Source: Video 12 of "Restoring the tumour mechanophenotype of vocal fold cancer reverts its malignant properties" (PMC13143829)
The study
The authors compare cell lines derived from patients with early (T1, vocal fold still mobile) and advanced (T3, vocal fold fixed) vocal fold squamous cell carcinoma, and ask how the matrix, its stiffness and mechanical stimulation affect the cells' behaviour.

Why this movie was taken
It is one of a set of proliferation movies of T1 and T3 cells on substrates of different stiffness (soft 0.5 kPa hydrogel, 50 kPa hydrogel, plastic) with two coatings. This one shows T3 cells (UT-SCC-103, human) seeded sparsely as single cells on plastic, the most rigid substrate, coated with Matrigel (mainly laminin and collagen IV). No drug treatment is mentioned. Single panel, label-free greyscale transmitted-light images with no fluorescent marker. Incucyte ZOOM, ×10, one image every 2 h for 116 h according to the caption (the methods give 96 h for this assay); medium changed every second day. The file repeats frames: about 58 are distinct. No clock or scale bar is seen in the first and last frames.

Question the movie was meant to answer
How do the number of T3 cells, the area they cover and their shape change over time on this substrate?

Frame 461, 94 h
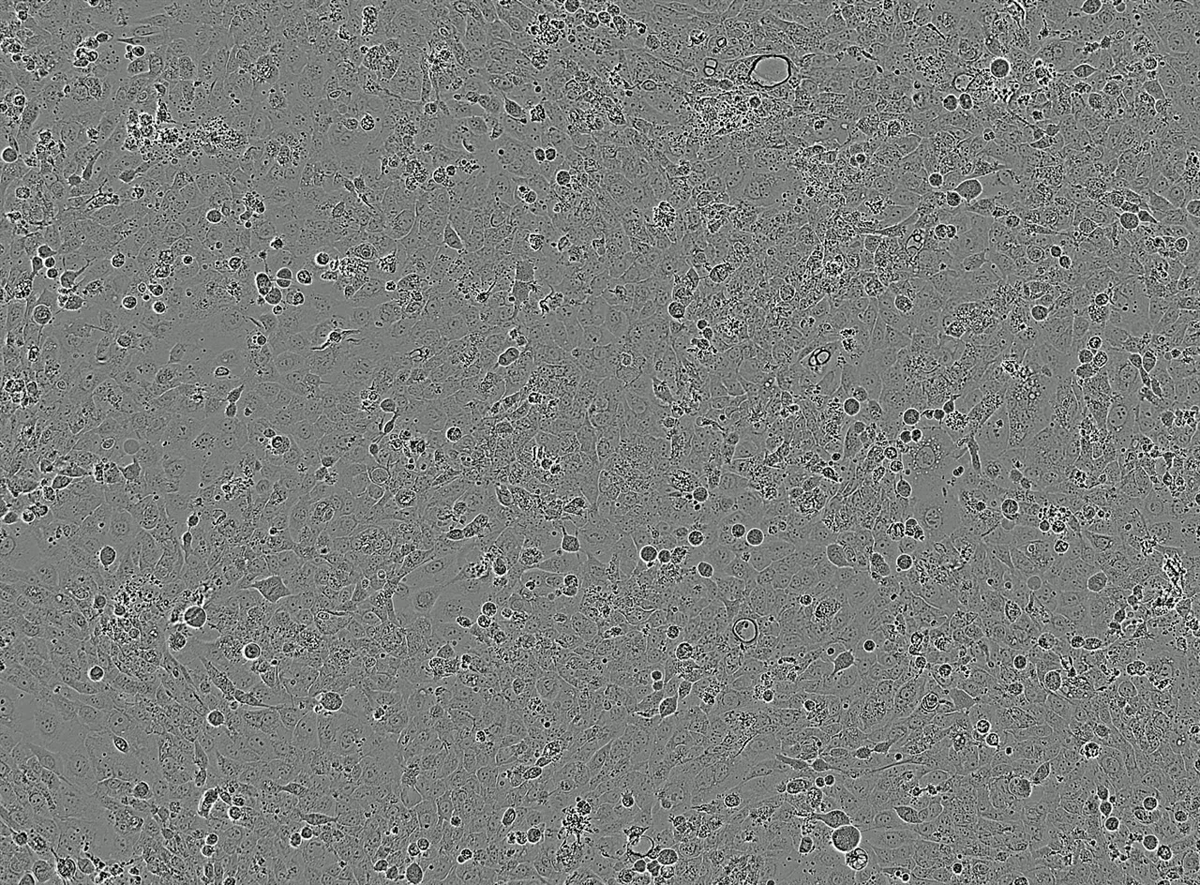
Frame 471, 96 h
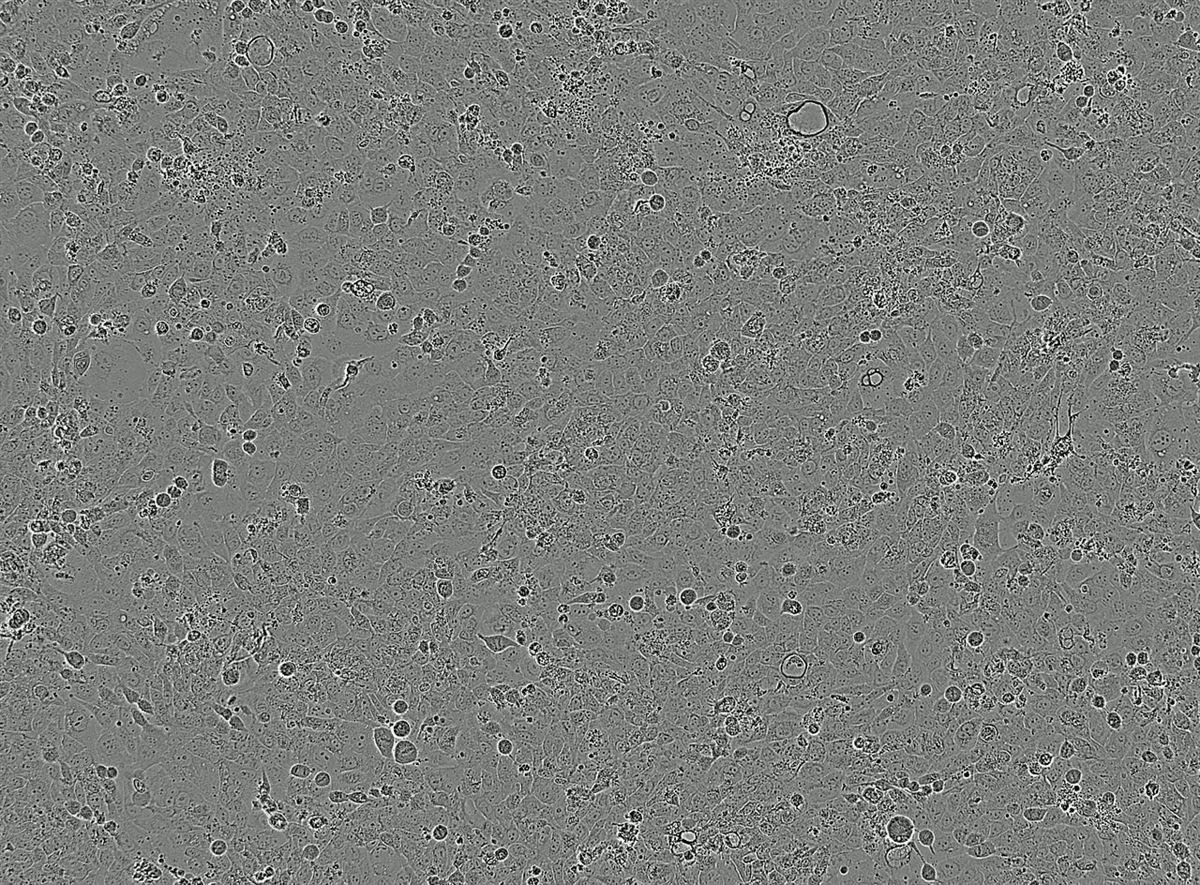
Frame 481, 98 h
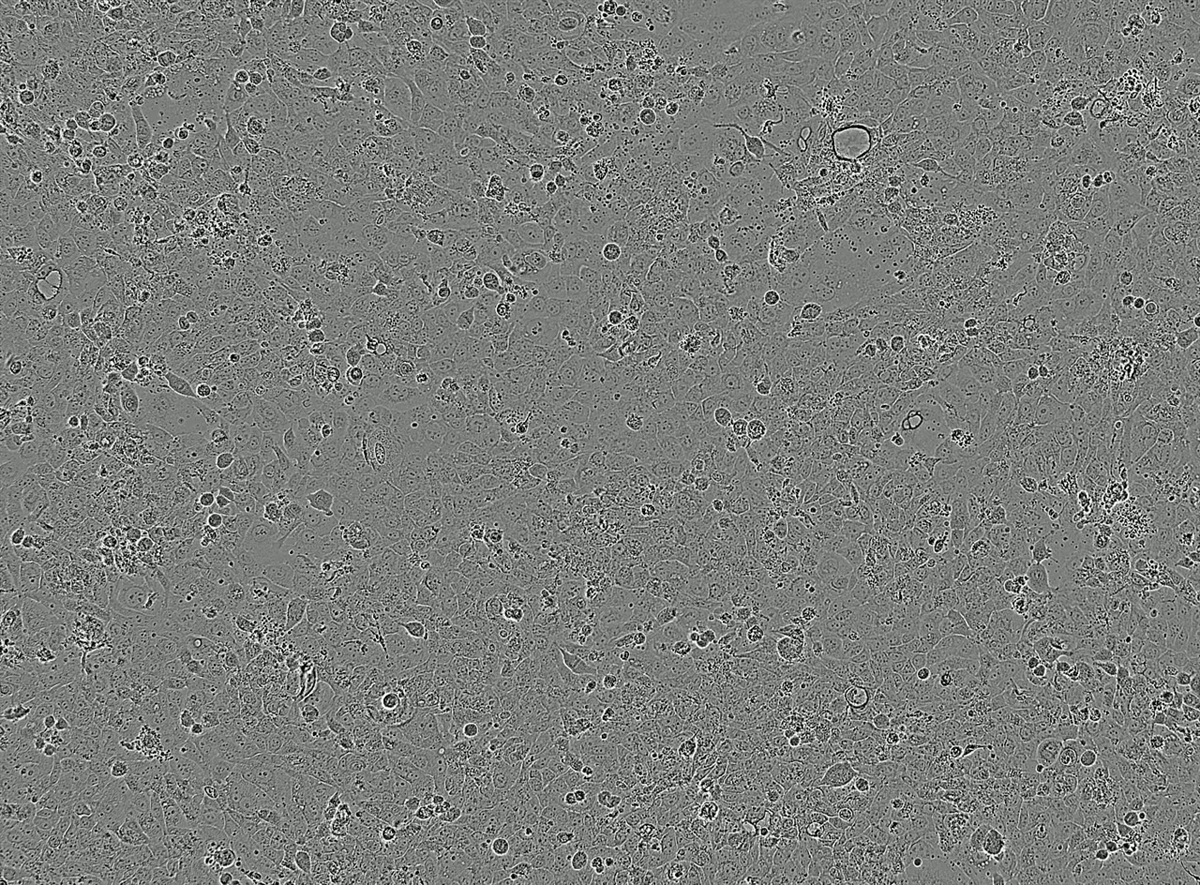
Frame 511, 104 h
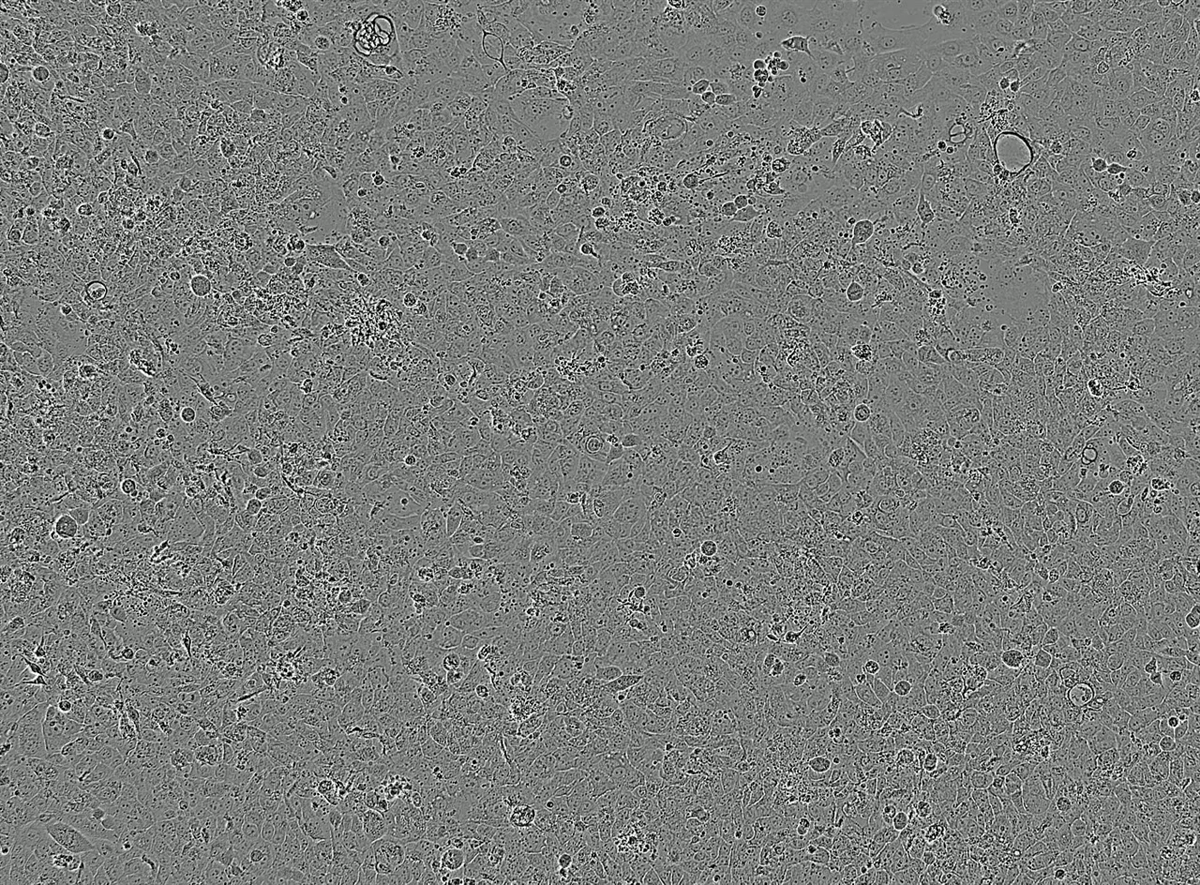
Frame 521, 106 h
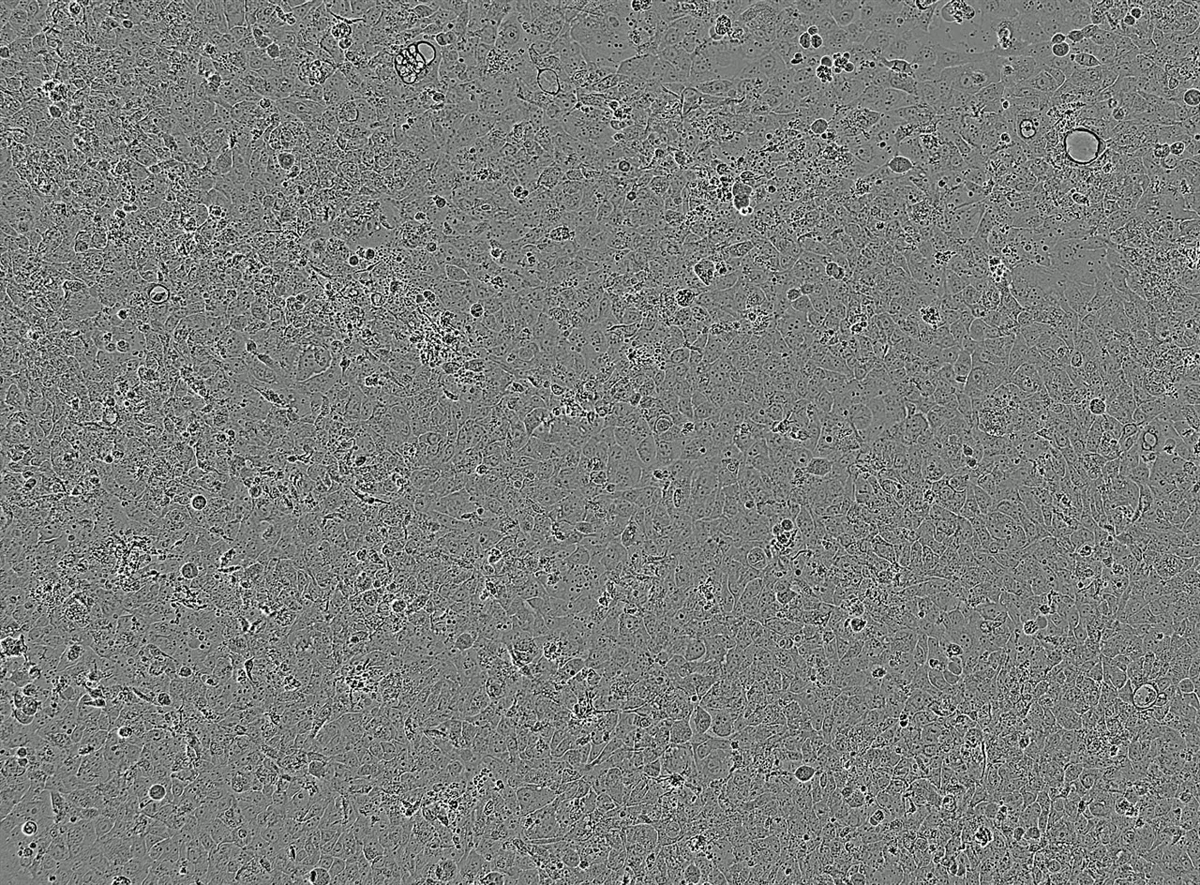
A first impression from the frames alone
Curved paths suggest a millimetre-scale swirl rather than straight flow. Seen: the large vacuole enters from the top, descends steeply to about 96 h, levels near 103 h and rises slightly by 108 h, tracing a smooth arc. The multi-vacuolated structure enters later, also descends and levels (lowest near 112 h), but further left. A ring near the lower edge travels almost straight and about a quarter faster at 98-106 h. Inference: fast below, slow above and paths bending upward fit part of a large swirl centred above the field. By eye the arc radius is roughly 0.5-1 mm if this is a full x10 field. The different turning places suggest that the centre moves or the flow changes. Well walls could set this scale. Swirls are known in confluent epithelia, but one this large and persistent in this tumour line deserves a test.

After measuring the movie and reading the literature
Tumour cell stream bends; swirl not shown
Once these throat tumour cells fill the plate they all stream in one direction at roughly 40 micrometres per hour, and in this one well the stream bends gently over a few millimetres, but the tight curves drawn by single landmarks come partly from the whole stream changing direction over time, so a swirl is not shown.

Whether the flow closes into a swirl cannot be tested here: there is one field of one well, with no stitched image and no replicate of this condition.

What is seen is a stream. After T3 cells fill Matrigel-coated plastic, the sheet moves rightward from about 78 h; from 82 h its polarity is 0.86-0.99 and its speed 46-67 px per 2 h, about 33-47 um/h. The three landmarks ride it. The vacuole and the multi-vacuolated body trace the arcs described, with radii of 348 and 404 px. The lower ring is about a quarter faster at 98-106 h, but it also descended and then levelled, so 3 of 3 landmarks share the turn.

The shared turn is partly the whole stream veering: from about 30 degrees down at 86-94 h to horizontal at 102 h. Time change against spatial bend accounts for 21 and 19 degrees of net turning for the vacuole, 10 and 8 for the second body, and 30 and 11 for the ring. A path through a veering stream looks tighter than the stream is.

The bend is nevertheless real. Vorticity is anticlockwise in every window from 90 h and clearly exceeds strain at 96-106 h, which favours rotation. Circular streamlines beat parallel ones in 5 of 5 windows, but the fitted centre lies 810-1,910 px above the field, a radius of 2-3.3 mm rather than 0.5-1 mm. Synthetic streams round nearer centres were located correctly. Rigid rotation explains at most 0.48 of spatial velocity variance, and the fast-below gradient is gone by 102-114 h. A larger, non-rigid vortex remains possible.

A second T3 well on plastic, coated with collagen and fibronectin, also streams, but downward and without an anticlockwise bend in 0 of 4 windows. That makes 2 of 2 T3 plastic wells with flow and 1 of 2 with the bend. T1 on Matrigel plastic, not closed, and rounded T3 cells on two gels do not flow. A x20 T3 monolayer is only patchily ordered, so field-wide flow is not general to T3 sheets. Different directions argue against drift or plate-wide convection.

The source paper already names flocking in T1 and T3 monolayers, at about 50 um/h for T3, and a second paper reports sustained flocking of T3 vocal fold cancer cells. Vortices and millimetre-wide domains are known in keratinocytes. Left as new is a gentle millimetre-scale bend in one well. Its cause is untested.

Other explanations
1. Swirl centred 0.5-1 mm from the landmarks: about 4%. For: bend sense; transient fast-below gradient. Against: that centre (991,-184) misses directions by 21-22 deg at 92-100 h (no better than parallel flow) and by 29-33 deg at 98-114 h.
2. Larger vortex, centre 2 mm or more away, or well-scale circulation: about 15%. For: circular fit in 5 of 5 windows; rotation exceeding strain at 96-106 h. Against: rigid rotation explains only 0-0.48 of spatial velocity variance at 88-114 h (free affine, with more parameters, 0.28-0.86); fitted centre wanders; second T3 plastic well has no such bend (0 of 4 windows). A non-rigid vortex stays possible. Wells are 24-well plates, about 15-16 mm wide (established knowledge), so walls do not set a 0.5-1 mm radius.
3. Stage drift: below 2%. Speeds differ by row at one time (59-75 px); gel wells stay within 0-3 px/2h.
4. Handling or convection: about 3%. The other T3 plastic well flows downward, not rightward; T1 plastic does not flow. Medium-change times are not given, so this is not directly tested.
5. Detached sheet sliding passively: about 3%. No free edge or fold seen in the crops; adhesion not tested.

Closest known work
Nearest, opened: PMC12866692, sustained flocking of VFC T1 and T3 cells, T3 with the highest velocity, persistence and order parameter; EGF and connexin dependent. Same phenomenon; no swirl in the passages read.
- PMC13143829 (source, opened): T3 flocking, speed about 50 um/h against 33-47 here; no curvature.
- PMC11023523 (opened): HaCaT sheets order by vortex-antivortex annihilation across whole 7 mm wells. Precedent for large vortices and direction changes; different cells and trigger.
- PMC6131553 (opened): HaCaT cohorts with correlation lengths of several mm.
- PMC7075903 (abstract only): model of swirl-like correlations.
What is left as new: only the 2-3 mm bend of the T3 stream, seen in 1 well.

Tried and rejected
Whole-frame cross-correlation of raw images gave no usable peak after confluence; raw-intensity template PIV gave too few matches. Texture-energy ensemble correlation worked and was checked on synthetic rigid swirls and constant-speed circular streams. The automatic ring track drifted in y; crop readings were used. The first control-movie run gave no output and was repeated at half resolution. Fields at 60-78 h are patchy and not interpreted. The apparent stop of the second T3 well at 108-116 h vanished when a repeated frame was removed. That well did show transient opposite (clockwise) vorticity, +26 to +35 x10^-3 in some windows at 82-94 h while order was still low; it did not last.

